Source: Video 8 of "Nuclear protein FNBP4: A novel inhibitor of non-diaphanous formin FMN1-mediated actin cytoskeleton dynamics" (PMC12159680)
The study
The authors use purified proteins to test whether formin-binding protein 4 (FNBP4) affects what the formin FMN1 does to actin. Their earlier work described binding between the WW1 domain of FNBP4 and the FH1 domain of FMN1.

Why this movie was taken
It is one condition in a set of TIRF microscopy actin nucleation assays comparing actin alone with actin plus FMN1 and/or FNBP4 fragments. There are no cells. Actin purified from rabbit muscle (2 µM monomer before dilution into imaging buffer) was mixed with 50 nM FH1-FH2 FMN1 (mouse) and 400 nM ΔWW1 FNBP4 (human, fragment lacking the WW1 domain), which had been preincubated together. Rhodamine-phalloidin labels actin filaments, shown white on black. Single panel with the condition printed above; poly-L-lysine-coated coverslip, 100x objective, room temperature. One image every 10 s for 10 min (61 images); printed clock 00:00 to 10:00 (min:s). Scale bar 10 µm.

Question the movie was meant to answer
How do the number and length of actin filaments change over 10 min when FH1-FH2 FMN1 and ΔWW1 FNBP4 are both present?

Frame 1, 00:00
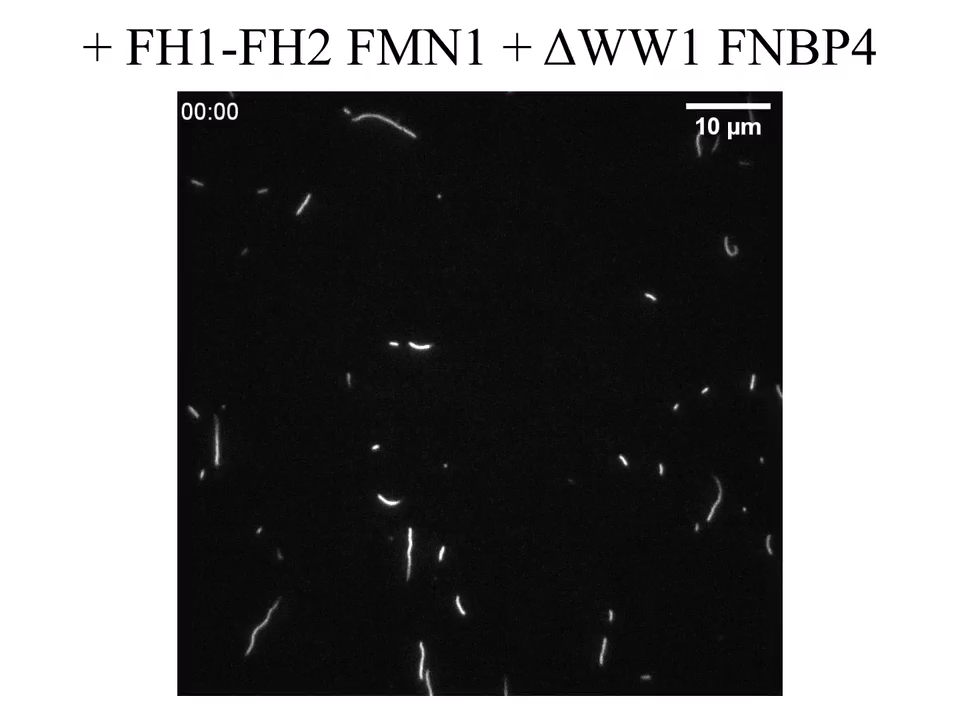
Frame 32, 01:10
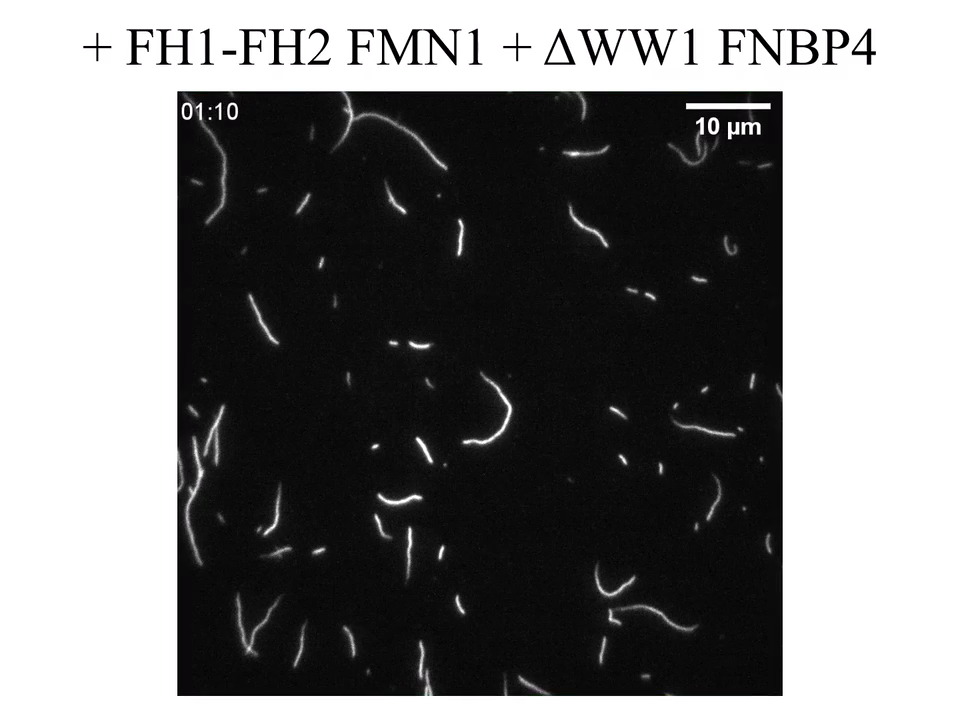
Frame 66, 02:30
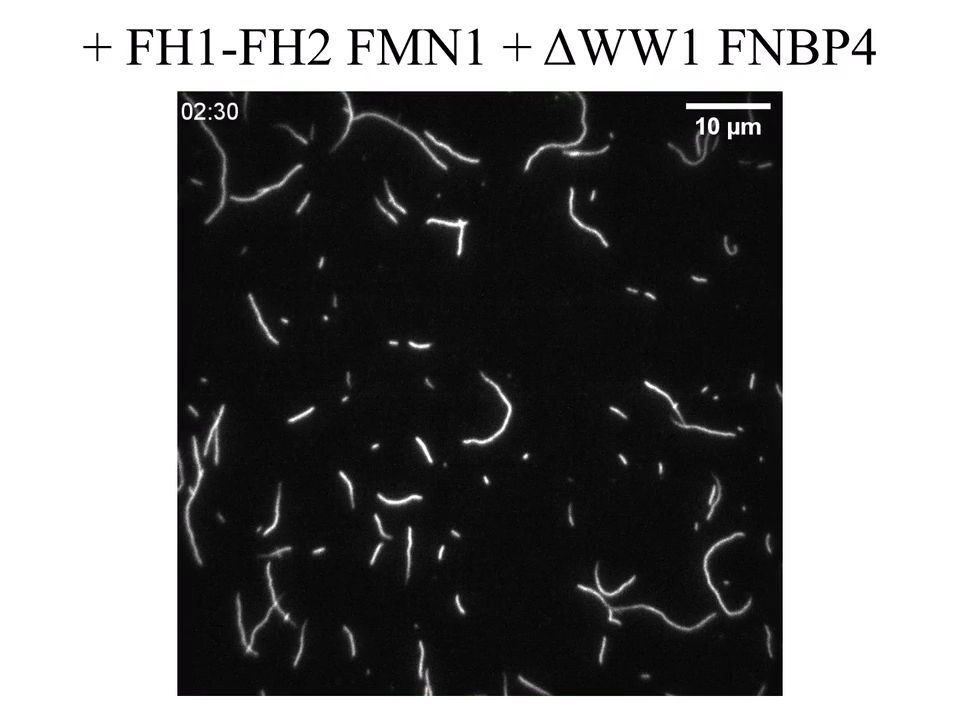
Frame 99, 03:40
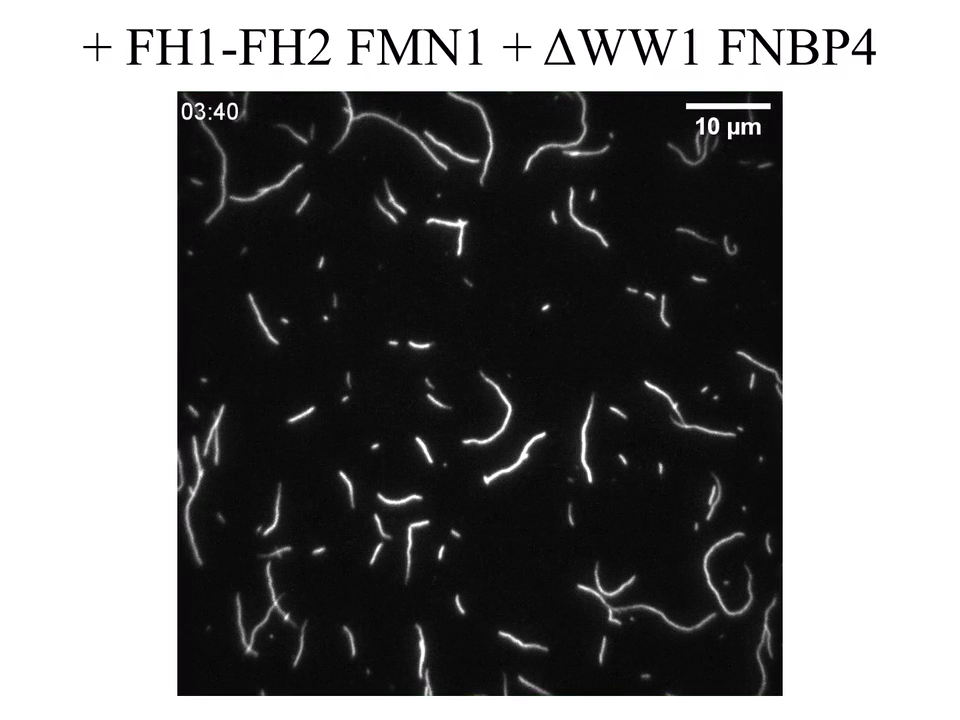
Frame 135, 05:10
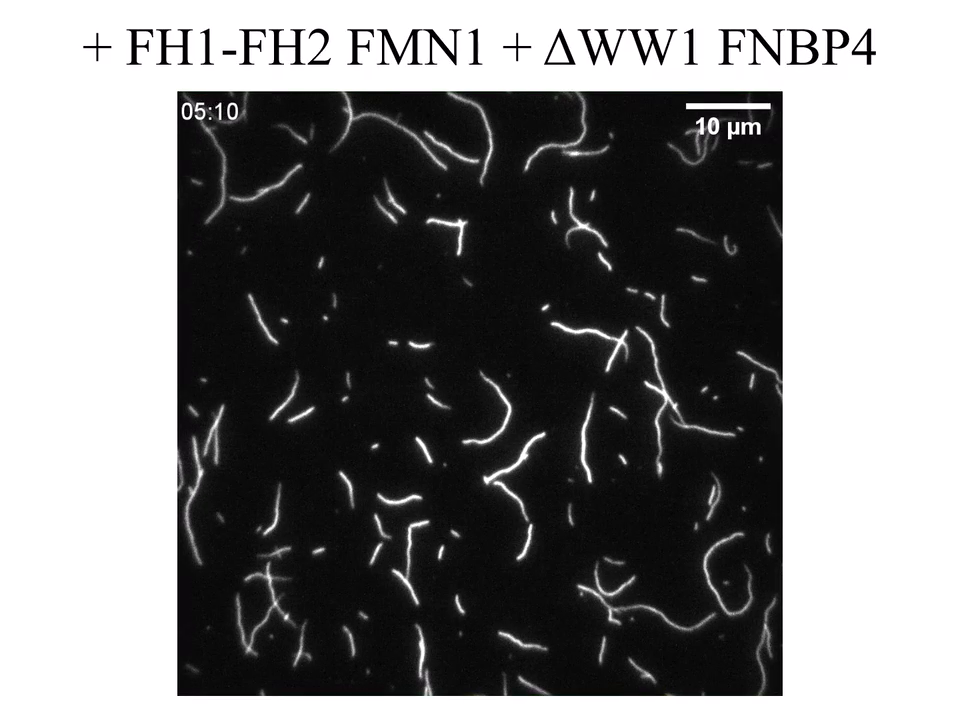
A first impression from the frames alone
A filament landed along a path already marked by two separate point-like contacts. Two point-like contacts about 5 µm apart are present by 02:10 and stay unchanged through 03:20. By 03:40 a filament of about 9–10 µm lies over both: one is its end (the later Y vertex) and the other sits on a small bend or bright spot along it. One reading is a single filament held at two points for over a minute, its slack loop out of the evanescent field, and then zipped down. That would mean some counted 'short filaments' are anchor points of long ones, inflating number and deflating length. The other reading is that two short filaments acted as docking sites, for instance through formin or FNBP4 contacts. The notes describe the landing but not its match to the earlier spots.

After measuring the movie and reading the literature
Floating filament settles onto two short filaments
In a test-tube actin assay, a long filament settled in two steps onto two short objects already stuck to the glass; in this one event both look like separate short filaments rather than the long one's anchor points, and such a double contact is not clearly more frequent than chance.

What could not be tested comes first: the export is saturated, so added brightness cannot be measured; no protein is labelled at the contacts; there is one field per condition.

The landing over two older objects is real. The lower object is present by frame 53, the upper by frame 59, and both stay within 0.3 pixel while the field does not drift. The landing has two steps: at 03:30 the upper arc is down and stops at the upper object; at 03:40 the rest is down and ends at the lower one.

Anchors or separate filaments? In this one event, separate filaments fit better. The lower object is a short rod at 88 degrees to the filament and stays as a crossbar. The upper one lies 3.2 pixels off the filament's centreline, and the line is 8.1 pixels wide there against at most 5.3 elsewhere. Against this, the upper rod is nearly parallel to the filament, so the case rests mainly on the lower rod and the upper offset.

Does it happen more than by chance? I compared landings with the same shapes moved and turned at random. The main excess is from one-image-old spots: 11 of 116 landings in V8, 8 of 96 with FMN1 alone and 6 of 27 in plain actin, each with under one expected. Of these V8 spots, 9 of 12 lie in line at the end of the new filament, as expected for a filament's own tip landing first. This needs no formin. It supports a narrow form of the reader's anchor idea: 15 of 56 new spots in V8 and 6 of 14 in actin alone belong to a longer object one image later. Whether this shifts the paper's end-point counts was not tested.

For older spots, V8 gives 14 of 116 against 6.3 (p about 0.005), while FMN1 alone gives 4 of 96 against 3.5 and FH2 5 of 84 against 7.0. At the highest threshold V8 weakens (p 0.07) and FH2 shows an excess (7 of 63, p 0.035), so the contrast is not firm. Double contacts with old spots are 1 of 116, 0.27 expected.

The opened figures (1, 2, 5) and passages read do not treat landing; the Fig S2 image could not be opened. Nearest known: trapping that spreads from a few contact points (PMC2768466), with methylcellulose bundling (PMC2443286). This is most likely ordinary landing beside other filaments; the cause of the V8 excess is untested.

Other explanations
1) One filament held at two points, slack loop out of the field: about 8%. For: tip-first landing does occur, e.g. 9 of 12 one-image-old spots in V8 and 4 of 6 in actin alone are in line with and at the end of the new filament; 3 of 15 old V8 spots are too, so longer tethering can occur; the upper object is nearly parallel. Against, for this event: lower object perpendicular, upper off the centreline and widening it, different arrival times, no wobble.
2) Specific docking through FMN1 or FNBP4: about 10-15%. For: FMN1 bundles actin (source Fig 5); V8 excess 14 of 116 vs 6.3. Against: V2 with the same formin 4 of 96 vs 3.5; V3 5 of 84 vs 7.0 although FH2 also bundles (but 7 of 63 vs 3.2 at a high threshold); no labelled protein; 1% methylcellulose.
3) Drift, repeated frames or bloom: <2%. Drift excluded; bloom widens but cannot give the crossbar or sideways bump.
4) Elongation from a spot: <3%. About 5 um appears in one 10 s step and comes from the far side of the lower spot.

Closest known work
Nearest: PMC2768466 (opened, passages): in surface trapping a polymer binds irreversibly starting at a few contact points from which adsorption spreads. Same: stepwise landing, tip-first spots. Differs: vimentin, AFM and simulation; no landing on other filaments.
PMC2443286 (opened, passages): methylcellulose above 0.2% bundles F-actin. Same: additive. Differs: bulk rheology.
PMC3281059 (opened, passages): methylcellulose and 1 mM Mg in TIRF buffers go with overlapping actin filaments. Same: buffer. Differs: motility beads.
PMC12159680 (source, opened): FMN1 bundling, not landing.
Left as new: only one example of landing on short filaments in this assay, and an unreplicated V8 excess.

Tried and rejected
Excess intensity after landing: unusable, saturated. Dim loop before landing: none, but not discriminating. All-age contact test: 27 of 116 vs 7.6, which mixes own tips with foreign spots; split by age in a check. Positive control: one-image-old class, 11 vs 0.86 in V8 and 6 vs 0.27 in actin alone. My earlier statement that both rods mismatch the filament direction was wrong for the upper one and is withdrawn. My earlier claim that anchors hardly affect end-point counts was not tested and is withdrawn. Searches for actin landing bias in TIRF counts found no direct match.

